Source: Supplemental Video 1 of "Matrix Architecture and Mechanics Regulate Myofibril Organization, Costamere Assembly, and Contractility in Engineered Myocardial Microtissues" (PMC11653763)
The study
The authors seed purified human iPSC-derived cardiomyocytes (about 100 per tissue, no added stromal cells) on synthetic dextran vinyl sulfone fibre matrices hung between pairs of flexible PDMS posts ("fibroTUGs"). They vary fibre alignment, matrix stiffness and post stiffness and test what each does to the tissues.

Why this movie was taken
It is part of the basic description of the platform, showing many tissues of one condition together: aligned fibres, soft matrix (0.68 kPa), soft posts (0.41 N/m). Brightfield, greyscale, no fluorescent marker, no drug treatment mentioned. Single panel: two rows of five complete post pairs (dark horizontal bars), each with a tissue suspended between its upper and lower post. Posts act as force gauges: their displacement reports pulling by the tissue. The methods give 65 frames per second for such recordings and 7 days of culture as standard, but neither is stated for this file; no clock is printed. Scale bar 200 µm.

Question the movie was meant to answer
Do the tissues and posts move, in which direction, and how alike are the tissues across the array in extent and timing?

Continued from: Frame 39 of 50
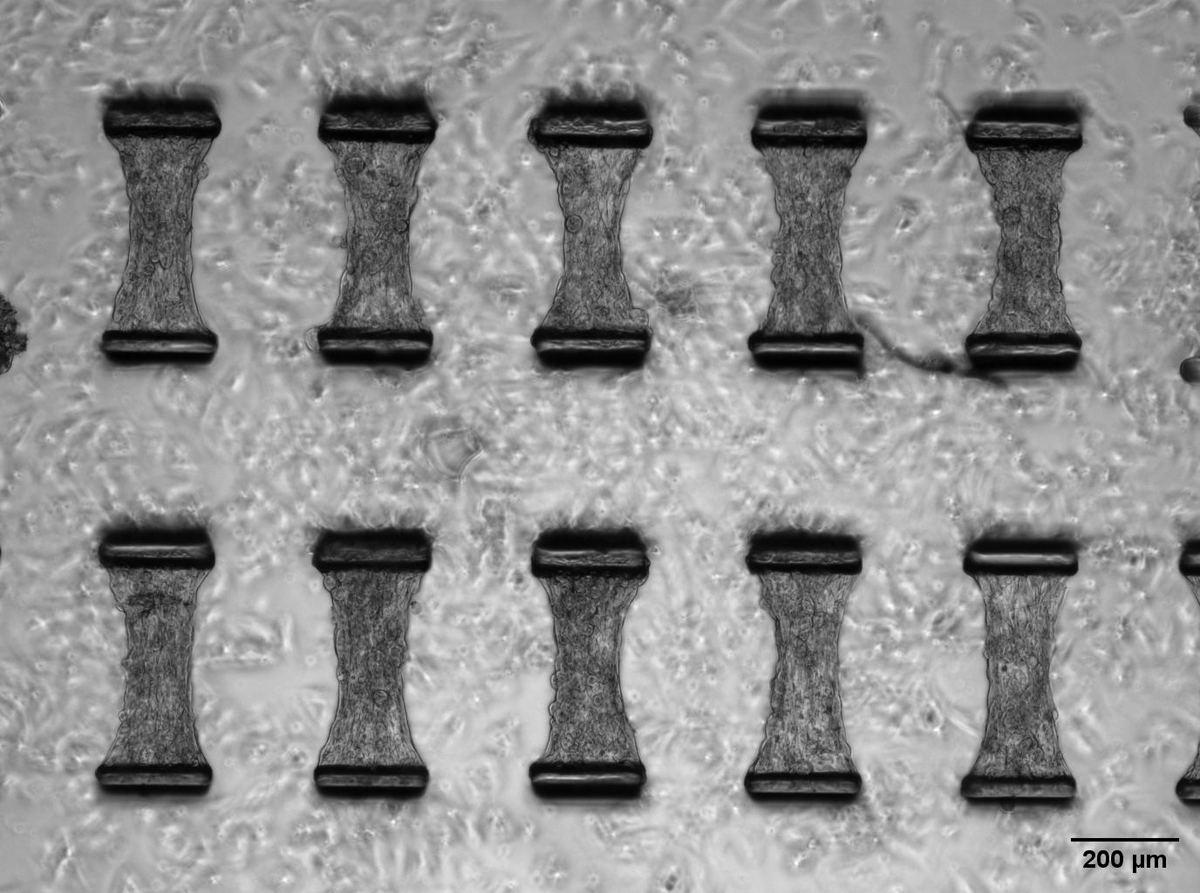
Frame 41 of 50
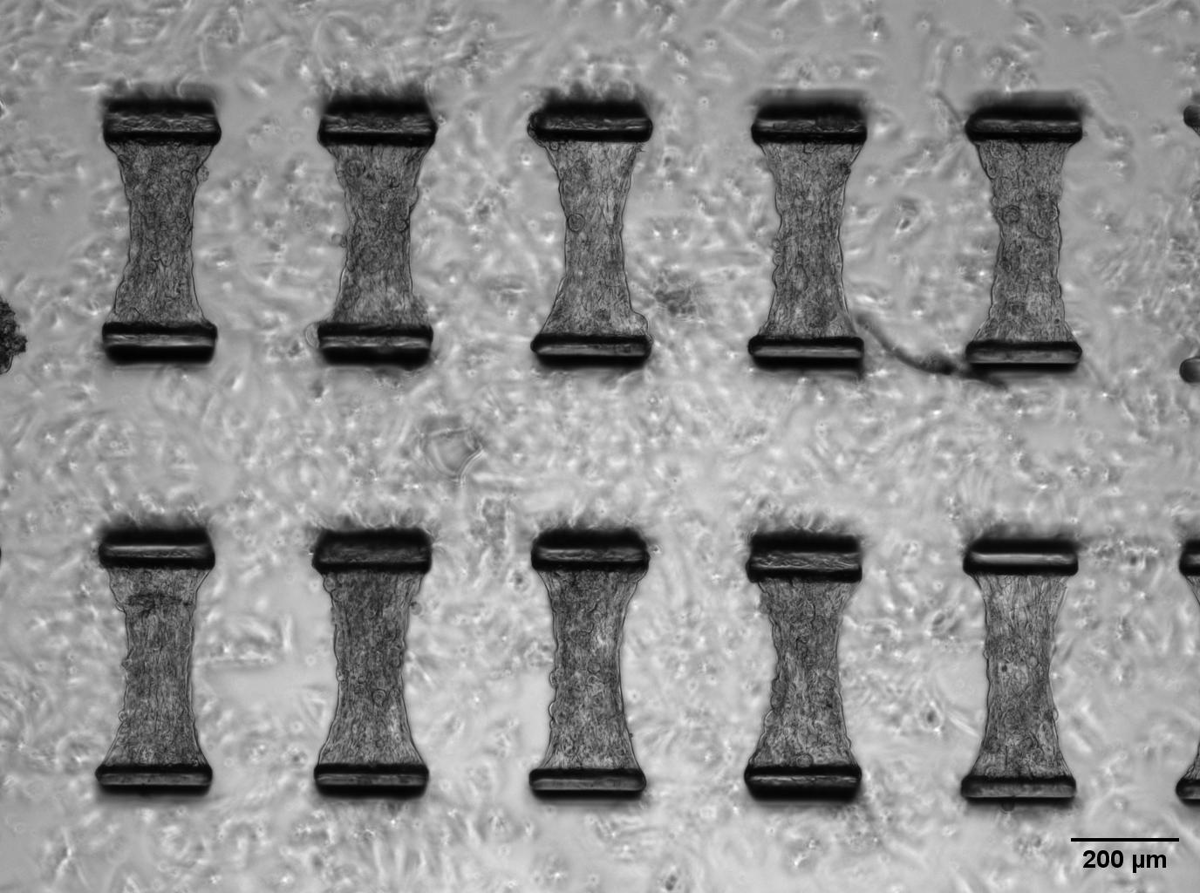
The later tissues are taking their turn in the seventh round, and the third and fourth lower-row tissues are clearly mismatched in rate. The fourth bends both posts inward by about 13 µm now, two frames after the third peaked; it was only starting one frame ago. Its beats have averaged about 6.5 frames apart and the third's about 6.2, so the lag has risen in every round from zero to about two frames. Slightly different intrinsic pacemaker rates explain this better than common pacing.

The first and second upper-row tissues shortened one frame ago, nearly seven and about six frames after their last beats, and both still hold their posts, the second already yielding. The third upper-row tissue stayed contracted one frame longer before lengthening, whereas the last upper-row and third lower-row tissues were already letting go. The second lower-row tissue is just starting; the remaining three are between beats.

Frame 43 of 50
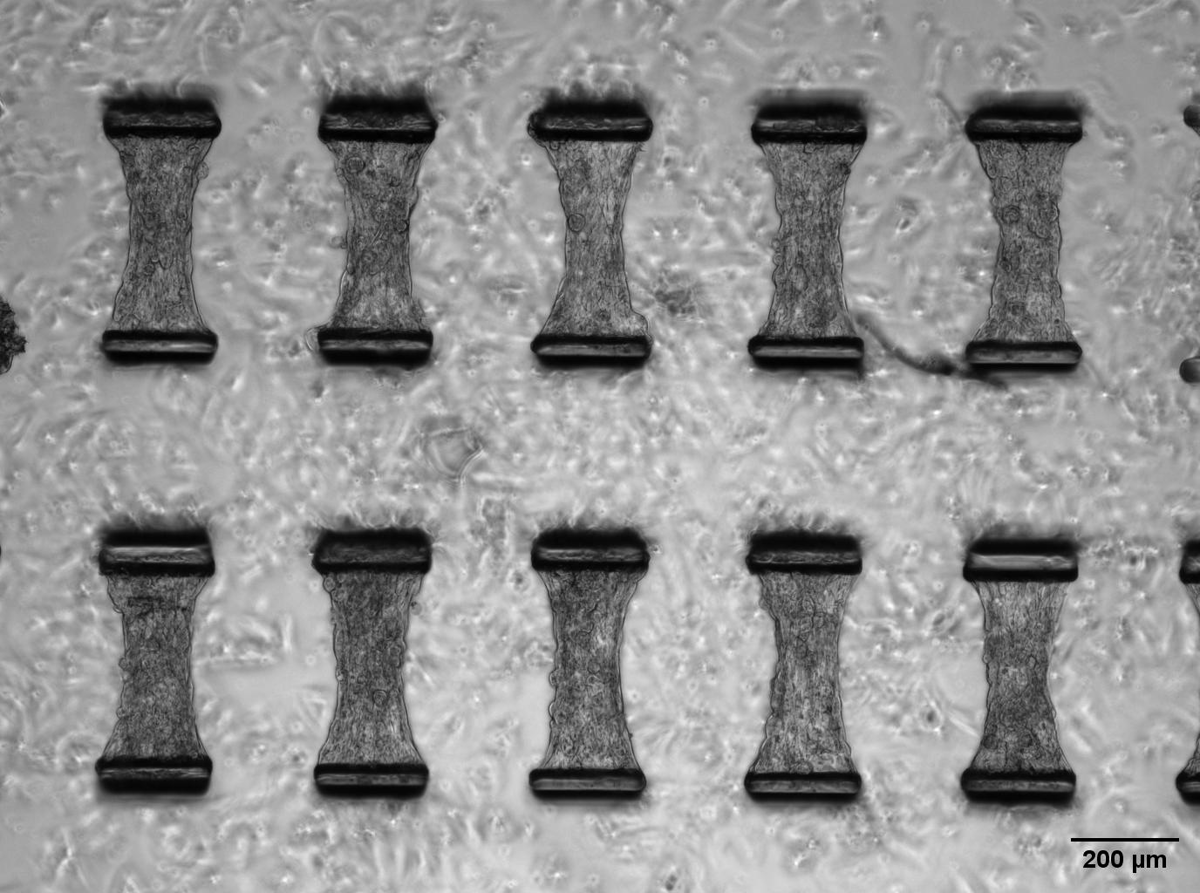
The two leftmost lower-row tissues close the seventh round, and the lower right-end tissue opens the eighth, so its pacemaker still leads. The leftmost pair both pulled strongly one frame ago, about six frames after their last beat. The second has now mostly lengthened, while the first still bends both posts inward by roughly 11 µm. The second had already begun to pull a frame before that, when the first was at rest, so a slightly later twitch in the first explains its later release without slower calcium removal or cross-bridge detachment.

The lower right-end tissue is now contracting along the fibre axis, its posts drawn in by roughly 10 µm and its mid-length sheet darker. Its beats have averaged 6.1 frames apart, with little sign of slowing.

The first and second upper-row and fourth lower-row tissues largely let go within one frame. The fourth lower-row tissue held longer in some earlier rounds, so its apparent twitch length depends partly on where sampling catches it. The other four tissues remain between beats.

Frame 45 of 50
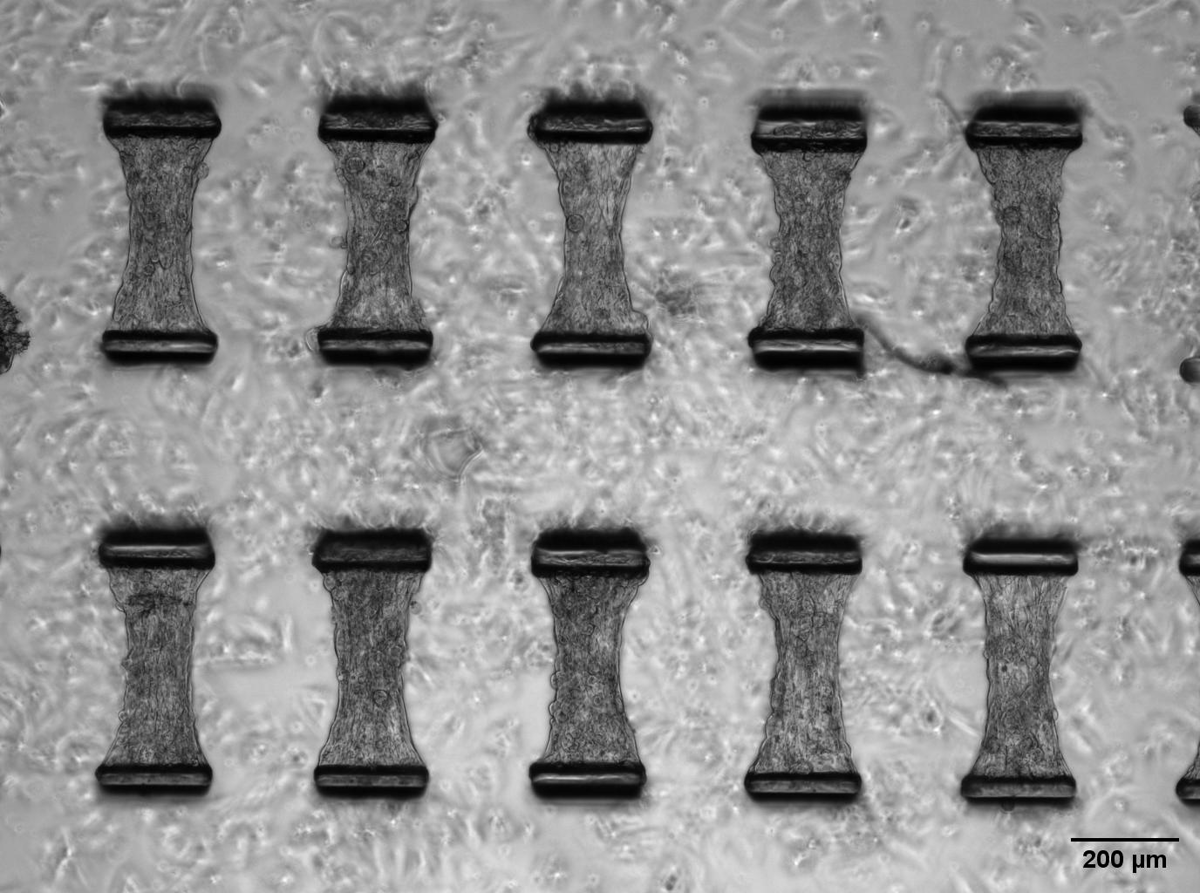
The eighth round is advancing, each tissue's pacemaker keeping its own nearly matched rate. The fourth upper-row tissue began contracting one frame ago, about one frame behind the lower right-end tissue, and now bends both posts inward by about 12 µm. In the sixth round it began with the lower right-end tissue, whose cycle is the shorter, so it has been falling behind since.

The last upper-row and third lower-row tissues were at rest a frame ago and now shorten together by about 10 µm, after six to six and a half frames. The last upper-row tissue trails its strand-linked neighbour by slightly less than one frame, the smallest lag so far, as expected if the two simply differ in rate. The third upper-row tissue, which peaked close to the last in several rounds, is only starting, because its cycle is slightly longer.

The leftmost lower-row tissue mostly let go within one frame, and the lower right-end tissue relaxed over about two.

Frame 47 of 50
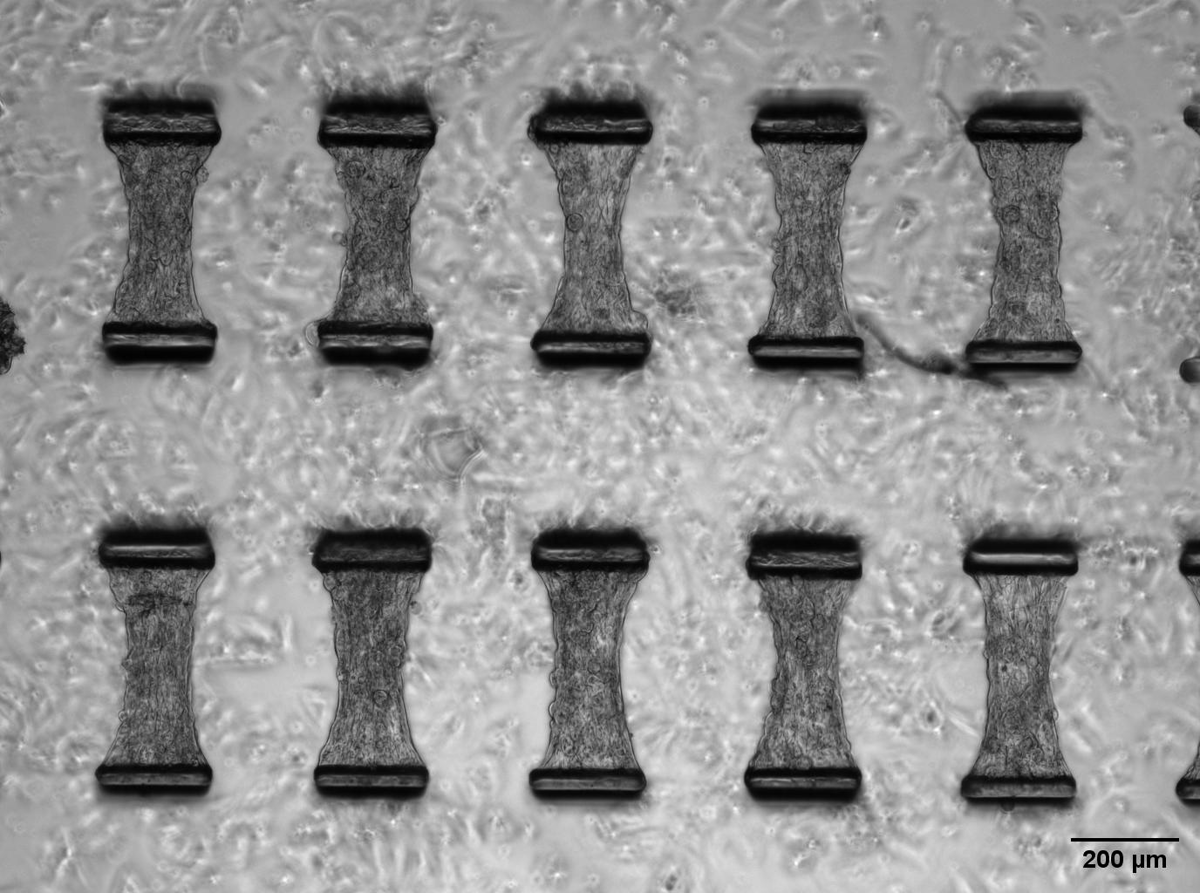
The eighth round has reached its later tissues, and the shifting order within it fits separate pacemakers with nearly matched rates. The third upper-row tissue, only starting when the last upper-row tissue was already pulling, peaked one frame later and is more than half released. The second upper-row tissue began shortening with it and is still contracted. The first upper-row tissue had barely begun a frame ago and now bends both posts inward by roughly 13 µm, between six and seven frames after its last peak.

The fourth lower-row tissue also contracts now, about six and a half frames after its last beat and more than two frames behind the third. That lag has kept growing slowly from zero, by about a third of a frame per round, so the two rates differ by about 5%. The fourth upper-row tissue mostly released within one frame and the third lower-row tissue over two, whereas the last upper-row tissue stayed shortened a frame longer. The two leftmost and right-end lower-row tissues are between beats.

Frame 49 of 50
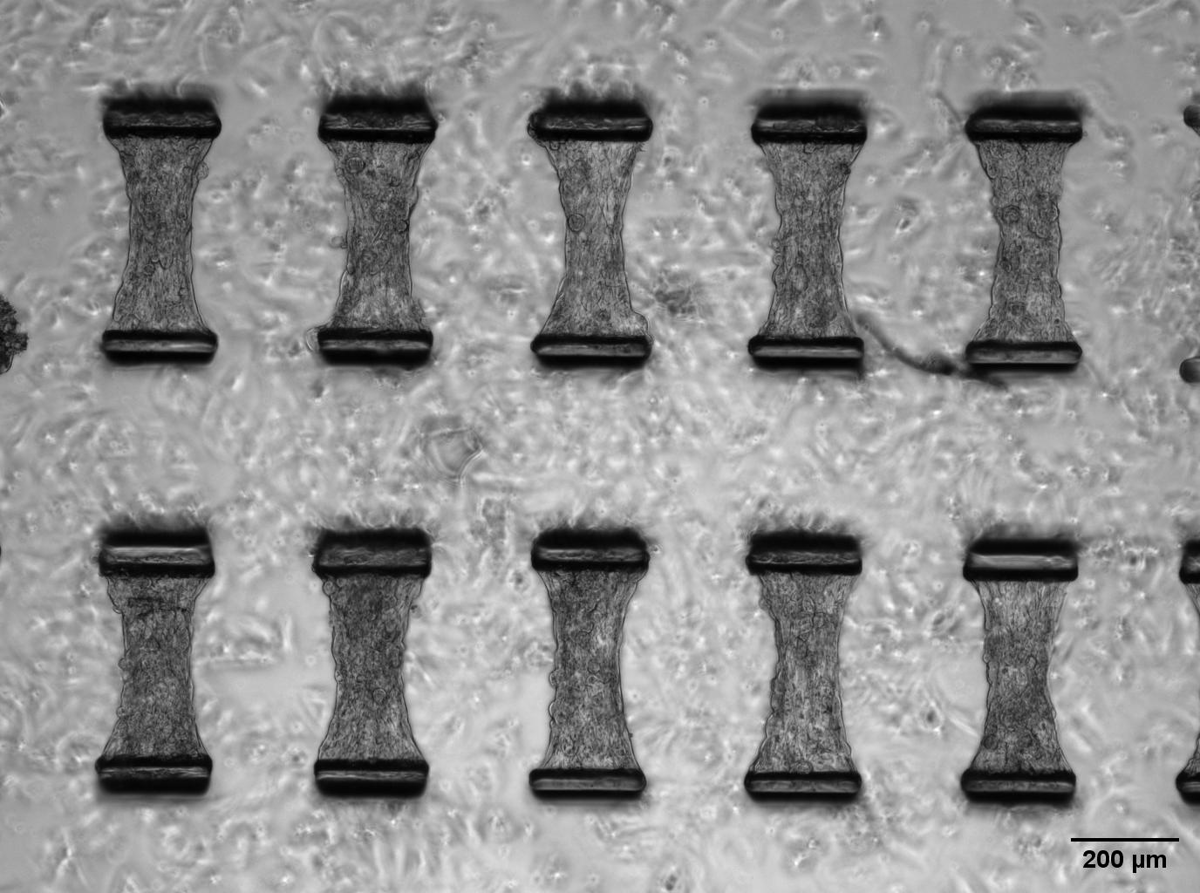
The two leftmost lower-row tissues close the eighth round while the lower right-end tissue opens a ninth. The second lower-row tissue shortened strongly one frame ago, about six frames after its last beat, and still holds its posts. The first was just beginning then and pulls hardest now, its grain darker and mottled. This small onset lag has recurred in every round and explains the first tissue's later recoveries.

The lower right-end tissue was at rest a frame ago and now bends both posts inward, again six frames after its previous beat. It began the recording in step with the first upper-row tissue; that tissue's eighth beat came nearly four frames after its own, so the order of the array has not stayed fixed. The first upper-row tissue lets go over two frames and the second within one, while the fourth lower-row tissue peaked a frame ago and then released.

Across the recording, all ten tissues pull along the fibre axis, by roughly 10-14 µm per post. Their cycles run from about 6.1 to 6.7 frames and their phases drift, as separate pacemakers would.

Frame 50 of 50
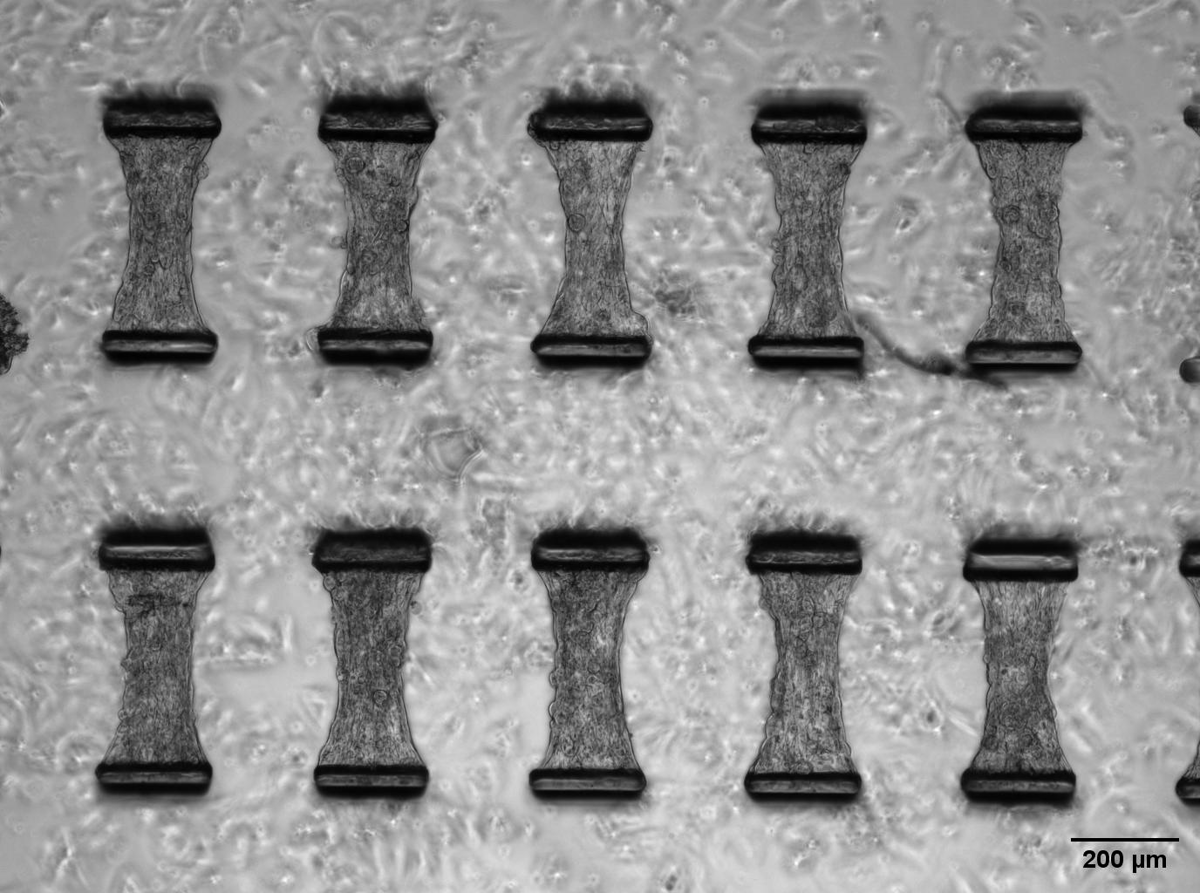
The ninth round cannot be followed further, but the last interval shows the two leftmost lower-row tissues relaxing. Both let their posts spring outward by roughly 10 µm within one frame, probably as calcium is removed, cross-bridges detach and the bent posts stretch the sheets back. In the second, the lengthwise grain reappears as its cells lengthen. The first, which pulled hardest a frame ago, releases just as quickly, which further weakens slower calcium removal as the explanation for its later recoveries.

The lower right-end tissue still holds its posts inward, with little visible change, so this twitch spans two samples. The fourth upper-row tissue, which followed it by one frame in the last two rounds, has not clearly started. With its cycle of about six and a half frames against the leader's six, its lag should keep widening, and its next beat was due just after this sample. The remaining tissues stay between beats. Lags between tissues are therefore not fixed, and separate pacemakers with slightly different rates fit best.

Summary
Ten small sheets of iPSC-derived cardiomyocytes work as separate miniature heart muscles. In cardiomyocytes generally, excitation raises calcium, myosin shortens the sarcomeres, and calcium removal lets them lengthen. Here the shortening runs along the fibres and bends both posts inward; when it ends, the bent posts probably help stretch the sheet back.

Every tissue beat seven to nine times, very regularly, but at its own rate: from every 6.1 frames (lower right-end) to every 6.7 (first upper-row). These two were contracted together at frame 1, with the third and last upper-row tissues; by their eighth beats they were nearly four frames apart (frames 43 and 47). The third and fourth lower-row tissues also started together (frame 2) and ended more than two frames apart (frames 45 and 48). Twitches lasted two to three samples. All sheets stayed attached, with no change in resting length or weakening. There is no clock, but in the paper's full-rate movie of a similar tissue one twitch takes about ten times as many frames. If that movie runs at 65 per second, frames here are about 0.15 s apart and tissues beat about once a second, assuming no beats are hidden between frames.

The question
The movie answers this well. Direction is clear: all ten tissues move, and both posts come inward along the fibre axis (compare the lower right-end tissue at frames 1 and 15, and the fourth lower-row tissue at frames 28 and 50). Extent is alike: peaks run from about 10 µm per post (third lower-row) to 14 µm (fourth and last upper-row), or 4-6 µN at 0.41 N/m, shortening each sheet by 5-7%. Timing is alike in rate, within about 9%, but not in phase, and the phases drift. The detailed rise and fall of a twitch are not resolved, and one condition cannot show what alignment or stiffness does.

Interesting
1. The drifting phases argue strongly against common pacing (high confidence). However, the out-of-focus cells beneath also twitch, by a few tenths of a micrometre, every 6.2 frames. The third lower-row and second upper-row tissues share that rate and hold a steady lag to the layer; the others do not. Some tissues might be linked to the layer, or simply match it (low confidence). Longer recordings with calcium imaging of both planes would tell.

2. A strand runs between the fourth and last upper-row tissues, yet the lag between them shrank steadily from nearly two frames to less than one. It therefore does not lock their rhythms (moderate to high confidence), though weak influence is possible. Pacing one tissue while imaging calcium in both would test it. The two leftmost lower-row tissues, with no visible link, kept a constant lag of about half a frame; a hidden connection or chance could explain this.

3. The sheets stay narrow-waisted even when relaxed, suggesting standing tension or earlier compaction (moderate confidence); twitch displacement would then miss part of the load. Measuring the posts before and after blocking myosin with blebbistatin, or after removing the tissue, would separate active tension from fixed remodelling.

